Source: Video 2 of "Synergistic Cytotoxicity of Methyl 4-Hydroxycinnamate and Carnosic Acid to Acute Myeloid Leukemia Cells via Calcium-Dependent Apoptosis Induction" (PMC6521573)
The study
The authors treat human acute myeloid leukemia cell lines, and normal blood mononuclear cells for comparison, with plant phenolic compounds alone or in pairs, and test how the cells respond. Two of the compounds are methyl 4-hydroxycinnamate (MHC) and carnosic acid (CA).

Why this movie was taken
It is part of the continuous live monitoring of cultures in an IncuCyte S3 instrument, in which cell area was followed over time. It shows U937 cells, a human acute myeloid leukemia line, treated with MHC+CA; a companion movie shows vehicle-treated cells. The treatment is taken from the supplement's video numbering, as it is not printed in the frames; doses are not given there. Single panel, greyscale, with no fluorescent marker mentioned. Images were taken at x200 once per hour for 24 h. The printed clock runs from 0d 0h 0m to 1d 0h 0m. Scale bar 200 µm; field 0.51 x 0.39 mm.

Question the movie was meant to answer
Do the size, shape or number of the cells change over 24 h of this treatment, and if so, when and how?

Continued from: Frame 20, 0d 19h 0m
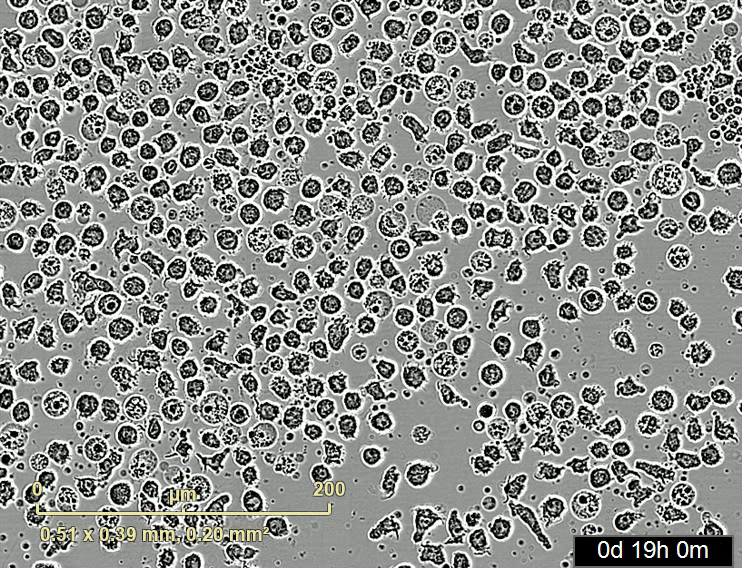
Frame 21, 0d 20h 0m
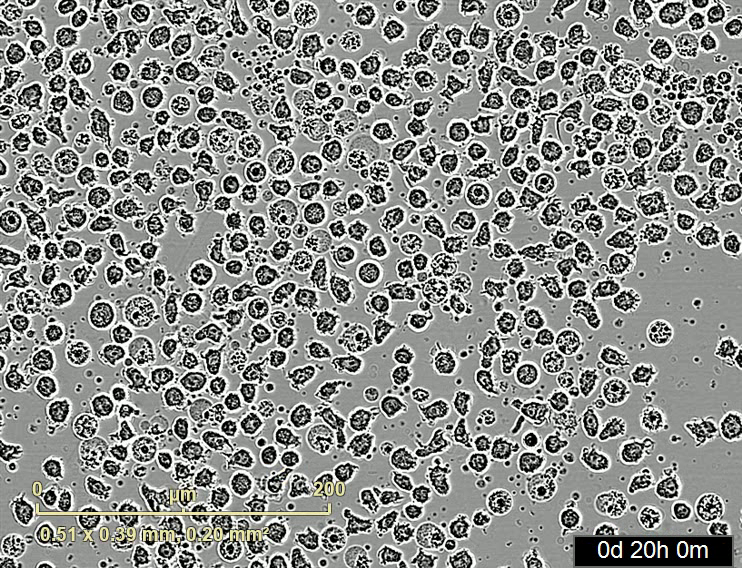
Blasts keep irregular outlines while leaky corpses linger among them. Tapered and comet-tailed cells remain common, a little over a quarter of the compact cells, which is close to the share in the vehicle culture. One blast has a curved arm along its side, and an angular one has fine filaments beside a straight rod about 14 µm long. The elongated cell and the fan-edged one cannot be identified after another shift, so neither establishes sustained spreading; the usual restless cortex of U937 cells explains most of these shapes as well as polarisation or early disassembly would.

The pale touching pair recurs beside other low-contrast cells, strengthening the idea that permeabilised corpses persist for hours without phagocytes to clear them. One ballooned cell combines a clear cap, crowded granules and a dense dark body, so that body can accompany failing volume control and is not confined to compact cells.

Both patches of round bodies look looser and more strung out, yet their pieces stay discrete, consistent with sealed fragments being dispersed by fluid movement. Compact, spiky blasts persist. Neither division figure of the last hour can be matched to daughters.

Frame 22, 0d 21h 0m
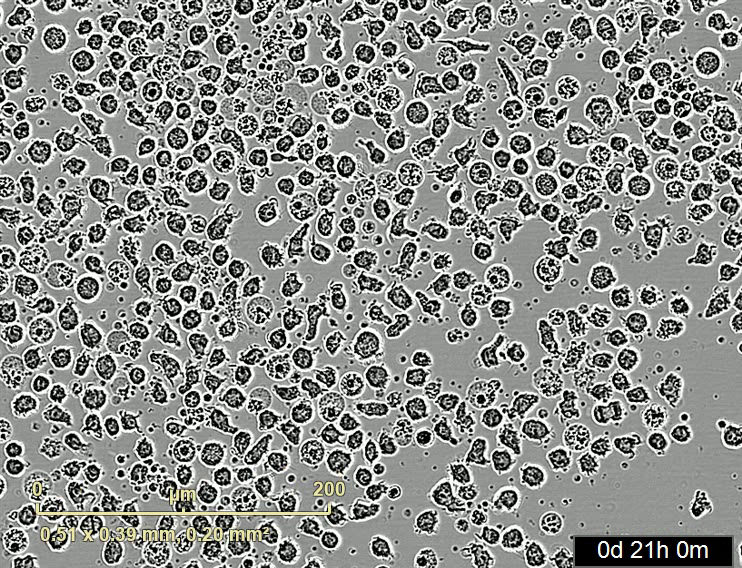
At least one blast is caught dividing: an hourglass-shaped cell about 20 µm long is pinched symmetrically, with a dark bar in each half and a clear zone between, as in late anaphase or early cytokinesis. A dying cell being pinched would be unlikely to show two matched halves, and vehicle cells divide with the same form. Proliferation therefore continues in some cells while others die.

Several other blasts have a distinct body and narrow tail. Two slender cells, about 30–35 µm long, lie near each other, another has a knobbed neck, and a few are bent or club-shaped. Actomyosin is probably contracting one end more than the other, as in a uropod; early apoptotic disassembly could also pull out tails, but tapered cells are common in the vehicle culture too, so the shape alone does not mark dying or differentiating cells. Curled filaments loop from a few otherwise compact cells, and drift again prevents following any shape from the last hour.

Swelling and leakage continue without a clear rise. Pale, low-contrast cells remain grouped, and some ballooned cells still contain a dense dark body or granules crowded to one side. Discrete round bodies remain in loose patches, so many fragments are probably still sealed.

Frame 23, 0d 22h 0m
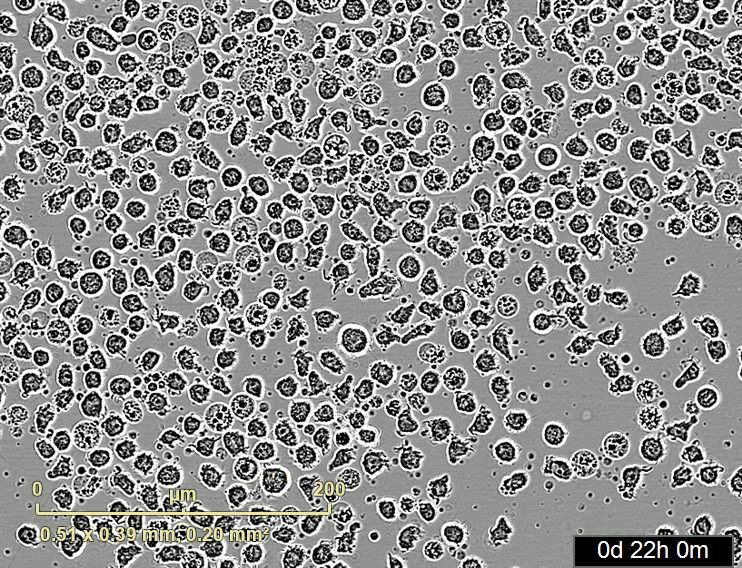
The blasts' outlines have not changed much: cells keep short tails, bent arms and corner filaments, and a little under a third of the compact ones are clearly longer than wide, as an hour ago. One club-shaped cell is about 20 µm long, and two longer bodies lie among crowded neighbours. The slender cells of the last hour cannot be identified, so lasting monocyte-like polarisation is still unsupported. One large cell, about 17 µm across, is perfectly round with a bright margin, as in rounding for mitosis, but shows no furrow.

Failing volume control is clearest in four neighbouring cells. Three have a pale cap with granular contents crowded opposite it, while the fourth has a dense central body in a granular interior. They probably represent related stages of swelling, but chance grouping cannot be excluded and their order is not seen.

Fragmentation also continues, in a tight cluster of about ten round vesicles and a denser patch beside pale, probably leaky corpses. The dividing hourglass cell is not recognisable and no daughter pair can be linked to it, so the fate of its daughters is unknown. Many blasts stay compact and spiky.

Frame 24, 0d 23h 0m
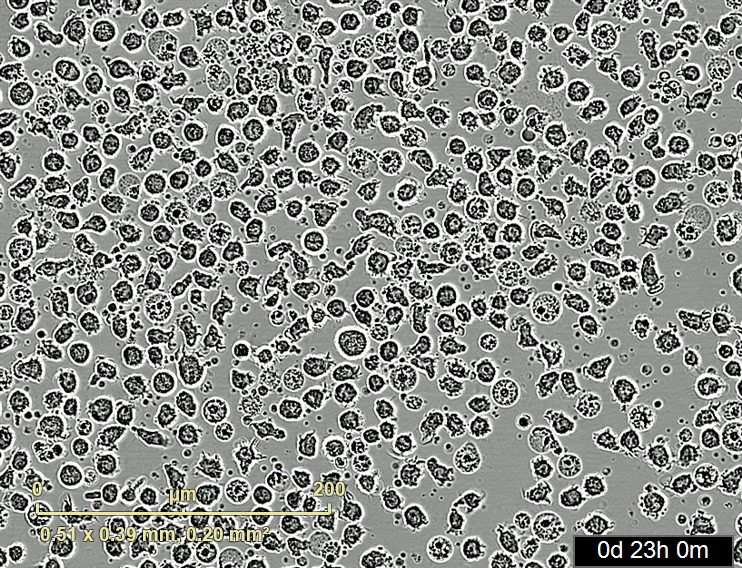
Swollen blasts are lingering in a stable, failed state rather than bursting quickly. The cell with a dense central body probably reappears beside the same blistered neighbour, at almost the same spacing. Both look little changed, and two other pale-capped cells now lie farther off. If the match holds, blistering and the dense body can each last at least an hour, so they need not be rapid steps in one sequence. Lost cortical attachment and failing ion pumps could maintain this state, though membrane leakage remains untested.

The dense patch of fragments also persists near pale corpses, consistent with poor clearance. Tapered, club-shaped and bent cells are as common as an hour ago, some 25–30 µm long, consistent with continuing cortical remodelling; none spreads broadly.

A few smooth, strongly refractile cells could be rounding for mitosis or simply large. The largest, about 19 µm across, lies almost where a similar round cell lay an hour ago. If it is the same cell, it has stayed round for at least an hour without cleaving, which hints at a delayed or blocked mitosis. Many blasts remain compact and spiky.

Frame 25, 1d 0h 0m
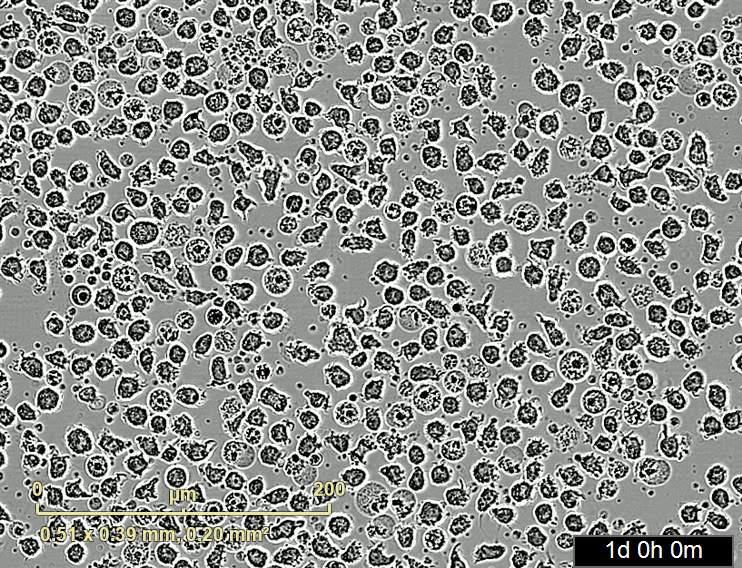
By 24 hours the blasts have split into mixed fates, with no shared collapse. Smooth, swollen cells up to about 20–25 µm across sit beside compact spiky cells, tapered ones and discrete round fragments. Over this last hour the mix is essentially unchanged. A spread, spiky cell of similar size lies near where the large round cell was an hour ago; if it is the same, it rounded and re-spread without dividing.

About ten dark bodies, 5–9 µm wide, lie beside a swollen cell, probably coarse apoptotic pieces or shrunken cells. Next to them, a rounded cell holds a dense 7 µm sphere within a clear ring, perhaps an engulfed corpse, a vacuole or a condensed nucleus.

Across the movie, fragmentation appeared by 3–6 hours and ballooning by about 7–8, both then levelling off. About 40 isolated fragments remain against two in vehicle, and about 6% of cells are swollen against 2–4%, so both are probably treatment effects, judged from one well each. Tapered shapes rose slowly, but only to roughly the share vehicle cells show throughout, so they are not evidence of differentiation. Several hundred cells and corpses are now in view, against 50 at the start; the vehicle count rises steeply too, so settling and drift dominate and number cannot measure survival.

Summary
U937 blasts keep their round form through a tensed actin cortex and their volume through ion pumps. At 0 h nearly all were compact, refractile and often spiky. By 3 h settling had doubled the cells in focus, many had lost their spikes and become rounder than vehicle cells, and the first vesicle clusters appeared. By 6 h about ten clusters and beaded processes showed a minority disassembling, probably by caspase-driven apoptosis. By 7–8 h more than a tenth of cells were smooth and swollen, some with pale caps and granules crowded aside, so volume control was failing, perhaps as secondary necrosis.

From about 9 h cells kept dying asynchronously, with no acceleration. Sharp-edged fragments persisted, so many probably stayed sealed and few were cleared. Elongated cells rose slowly, from about 5% at 2 h to 27–31% by 20–24 h, only to roughly the level vehicle cells show throughout. Some blasts still divided: figures with paired dark bars or a symmetric furrow appear at 18, 19 and 21 h, and less certainly at 15 and 17 h. At 24 h compact, swollen, tapered and fragmented cells coexisted.

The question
Shape changes: cells first lose spikes and round up (1–3 h), then a minority fragments (from 3–6 h) or balloons (from 7–8 h). Isolated fragments rise from about 0 to 40–60 by 8–15 h and then stay near 35–55; the vehicle field never exceeds ten. Swollen cells peak at 10–15% at 7–10 h and settle near 6%, against 2–4% in vehicle. Tapered forms also occur in vehicle, so they are not a sign of treatment. Size: compact cells stay near 13 µm, with swollen cells up to 20–25 µm and small fragments beside them. Number: cells in view rise from about 50 to several hundred, but vehicle cells rise too, from about 180 to 590, mostly within 6 h, so settling and drift dominate. Fragmentation and swelling are probably due to MHC+CA, a pair reported to cause calcium-dependent apoptosis in AML cells [PMC8615284]; one well each, at different densities, limits this.

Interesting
1. Beaded, branched processes appeared at 6 and 11 h. They may be apoptopodia that shed vesicles, as in dying THP-1 monocytic cells [PMC4490561], but could be retraction fibres or spreading. Confidence: low to moderate. Test: annexin V and a caspase-3/7 reporter imaged every minute, with caspase or pannexin-1 inhibitors.

2. Rounded cells held one dense body, often in a clear ring (8, 9, 13, 19, 24 h), sometimes in ballooned cells; a few vehicle cells show it too. It could be condensed chromatin, a vacuole or an engulfed corpse; the last would mean blasts clear neighbours. The body is real (high confidence), its identity unknown. Test: Hoechst and LysoTracker, plus co-culture with pHrodo-labelled corpses.

3. Dividing cells persist beside dying ones, so some blasts may escape, or death may depend on cell-cycle stage. One large cell perhaps stayed round from 22 to 23 h and re-spread by 24 h without cleaving, as in a failed mitosis. Confidence that division occurs: moderate to high; in the failed mitosis: low. Test: a histone and cell-cycle reporter with a viability dye, imaged every few minutes in matched-density vehicle and treated wells, with cells held in a weak gel.

